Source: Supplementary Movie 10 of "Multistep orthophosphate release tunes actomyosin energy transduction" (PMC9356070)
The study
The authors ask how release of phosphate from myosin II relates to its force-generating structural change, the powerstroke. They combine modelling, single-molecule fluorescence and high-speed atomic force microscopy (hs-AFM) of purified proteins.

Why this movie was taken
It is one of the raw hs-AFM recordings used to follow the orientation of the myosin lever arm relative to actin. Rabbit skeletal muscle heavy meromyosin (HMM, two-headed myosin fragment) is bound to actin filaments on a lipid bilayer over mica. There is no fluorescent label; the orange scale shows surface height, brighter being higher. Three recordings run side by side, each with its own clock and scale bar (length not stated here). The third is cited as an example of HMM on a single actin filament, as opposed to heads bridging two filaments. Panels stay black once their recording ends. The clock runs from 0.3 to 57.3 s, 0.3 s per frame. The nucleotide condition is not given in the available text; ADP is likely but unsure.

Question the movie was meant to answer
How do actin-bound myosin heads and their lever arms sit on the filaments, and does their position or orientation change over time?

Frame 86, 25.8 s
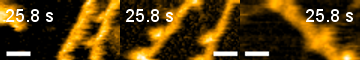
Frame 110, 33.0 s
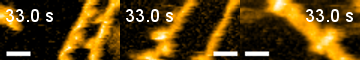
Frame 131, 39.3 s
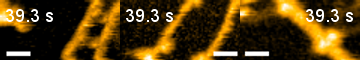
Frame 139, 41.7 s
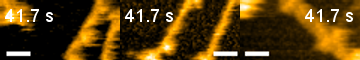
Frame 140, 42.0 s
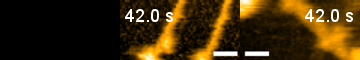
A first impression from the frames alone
HMM is lost from one filament in the same 0.3 s frame that a new peak appears on its neighbour. Seen: the flank-bound mass is present through 31.5 s. At 31.8 s its site is bare, and a second peak stands on the other filament on the side facing the vacated site. Known: HMM has two actin-binding heads on flexible levers and a short tail, so it can reach a nearby filament. Inference: the molecule may have handed itself across, with one head catching the neighbour before the other let go. Most work treats a head's fate on one filament, so filament-to-filament transfer would be worth documenting. No crossing was imaged, so release plus an independent arrival, or transport by the tip, remains possible.

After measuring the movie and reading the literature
Myosin vanishes here, appears on next filament
In one high-speed AFM recording of two actin filaments, a myosin mass left one filament as a similar mass appeared about 50 nm away on the other within a quarter of a second; one reverse swap between filaments and one swap along a filament followed the same pattern, but no crossing was seen and the scanning tip may be the cause.

What cannot be tested here comes first: tip force, scan direction, faster imaging, single-headed S1 and labelled molecules are all missing, and the count is small, 2 inter-filament swaps in 1 recording.

Two actin filaments lie side by side with muscle HMM on their flanks in 10 uM ADP. Until 31.5 s a tall mass sits on the inner flank of the right filament. At 31.8 s that flank is bare and a mass stands on the facing flank of the left filament, about 52 nm away. Both changes last. Overall brightness and position are steady across that frame. The observation is confirmed.

Two more swaps follow the pattern. At 20.4 s a mass leaves the left filament's inner flank as one appears on its outer flank. At 35.7 s the left outer mass goes as a dimmer one appears on the right filament, 0.43 of the lost signal. A detector without hand-drawn sites finds all three, but also unpaired losses and one unpaired gain. Three coincidences have a chance of 0.00025 with my pruned list and 0.004 with the full one; the two inter-filament swaps alone, 0.010 and 0.053. Free HMM was rinsed away. I favour local relocation of bound HMM at about 0.6.

The cause is open. Scanning runs bottom to top in recording 1. If the same holds here, the tip was on the departing mass in the first swap, which is cut off half-way. The key event shows a streak at the peak but no abnormal cut-off; the third shows no abnormal cut-off. The moves go in opposite directions, against simple dragging.

A hand-over is not shown. The authors' Supplementary Fig. 18b, which by eye is this recording, draws the upper left and right masses as one bridged molecule. Another faint strand, from the right mass to the top of the left filament, had faded before the key swap, and no strand joined the two swap sites then. A bridge between those sites appears only after the reverse swap, for three frames.

The paper reports bridging and warns that heads on one filament may change position; in what I read it does not report transfer between filaments. Among papers opened, myosin V foot stomping is next closest, on one filament. None of four other movies gave a clean inter-filament swap, though only Movie 3 is a usable negative. What is new is a timed loss-and-gain pair, not a proven transfer.

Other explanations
1. Tip-provoked release, then local rebinding (about 0.3, inside the main explanation). For: in frame 67 the departing mass is cut off mid-scan (row jump 0.57 against 0.13 +/- 0.09, rank 1 of 28); frame 105 has a streak at the peak and ranks 2nd of 139 for streak score, though that maximum lies on the peak itself. Against: no abnormal truncation at 105 (rank 11 of 16) or 118 (19 of 49); the two inter-filament moves go in opposite directions along x and all three run against the slow scan, so plain dragging is unlikely.

2. Independent loss and independent arrival (about 0.25). For: post hoc counting, full-list P 0.053 for inter-filament swaps, unpaired losses exist, unequal sizes at 118. Against: three clean coincidences (P 0.00025-0.004), rinsed sample.

3. Different molecule dropped by the tip, or HMM arriving from the lipid (about 0.12). Not excluded.

4. Drift, display, tip-shape or splice artefact (<0.03). Against: untouched neighbours and no frame-wide change.

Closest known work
Nearest opened: PMC9356070 (source). Same: HMM bridging two filaments in ADP, apparently this recording (Supplementary Fig. 18b); states that heads on one filament can detach and change position. Left as new: timed loss on one filament with gain on the other, not reported there.
- PMC4256461 (opened, keyword passages): myosin V foot stomp by HS-AFM; a head detaches and rebinds on the same filament. Differs: myosin V, same filament.
- PMC5983842 (opened, keyword passages): review of EM and HS-AFM; no HMM transfer in the passages read.
- PMC9610768 (opened, keyword passages): muscle HMM/S1, actin and Rng2; no transfer in the passages read.
- PMC5025751, PMC5346999 (not opened, abstracts only): myosin X on bundles and filopodia; ATP-driven, different motor.
- PMC11358558 (not opened, abstract only): two-headed myosin II binding.
The authors' ref. 50 on skeletal myosin HS-AFM was not found by search and not read.

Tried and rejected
- Drift, brightness or tip change at the key frame: not found.
- Tip drag: directions do not fit.
- Tip strike at every swap: clear only at frame 67; streak ranks 105 2nd, 67 29th, 118 39th.
- Bridge before the key swap: direct path shows nothing above background before 119.
- Unregistered detector: dominated by contrast and drift, replaced by the registered one.
- Low P from a pruned event list: weakened on the full list (0.004; inter-filament 0.053).
- Full-list count of 5 coincidences (P 0.00001) not used, since two of them (58, 124) I judged to be drift or brightness changes; at 58 the frame-wide measures do not prove this.
- Equal size of loss and gain as proof of identity: holds in 2 of 3 only.
- Rates from Movies 11 and 12: too many drift detections.

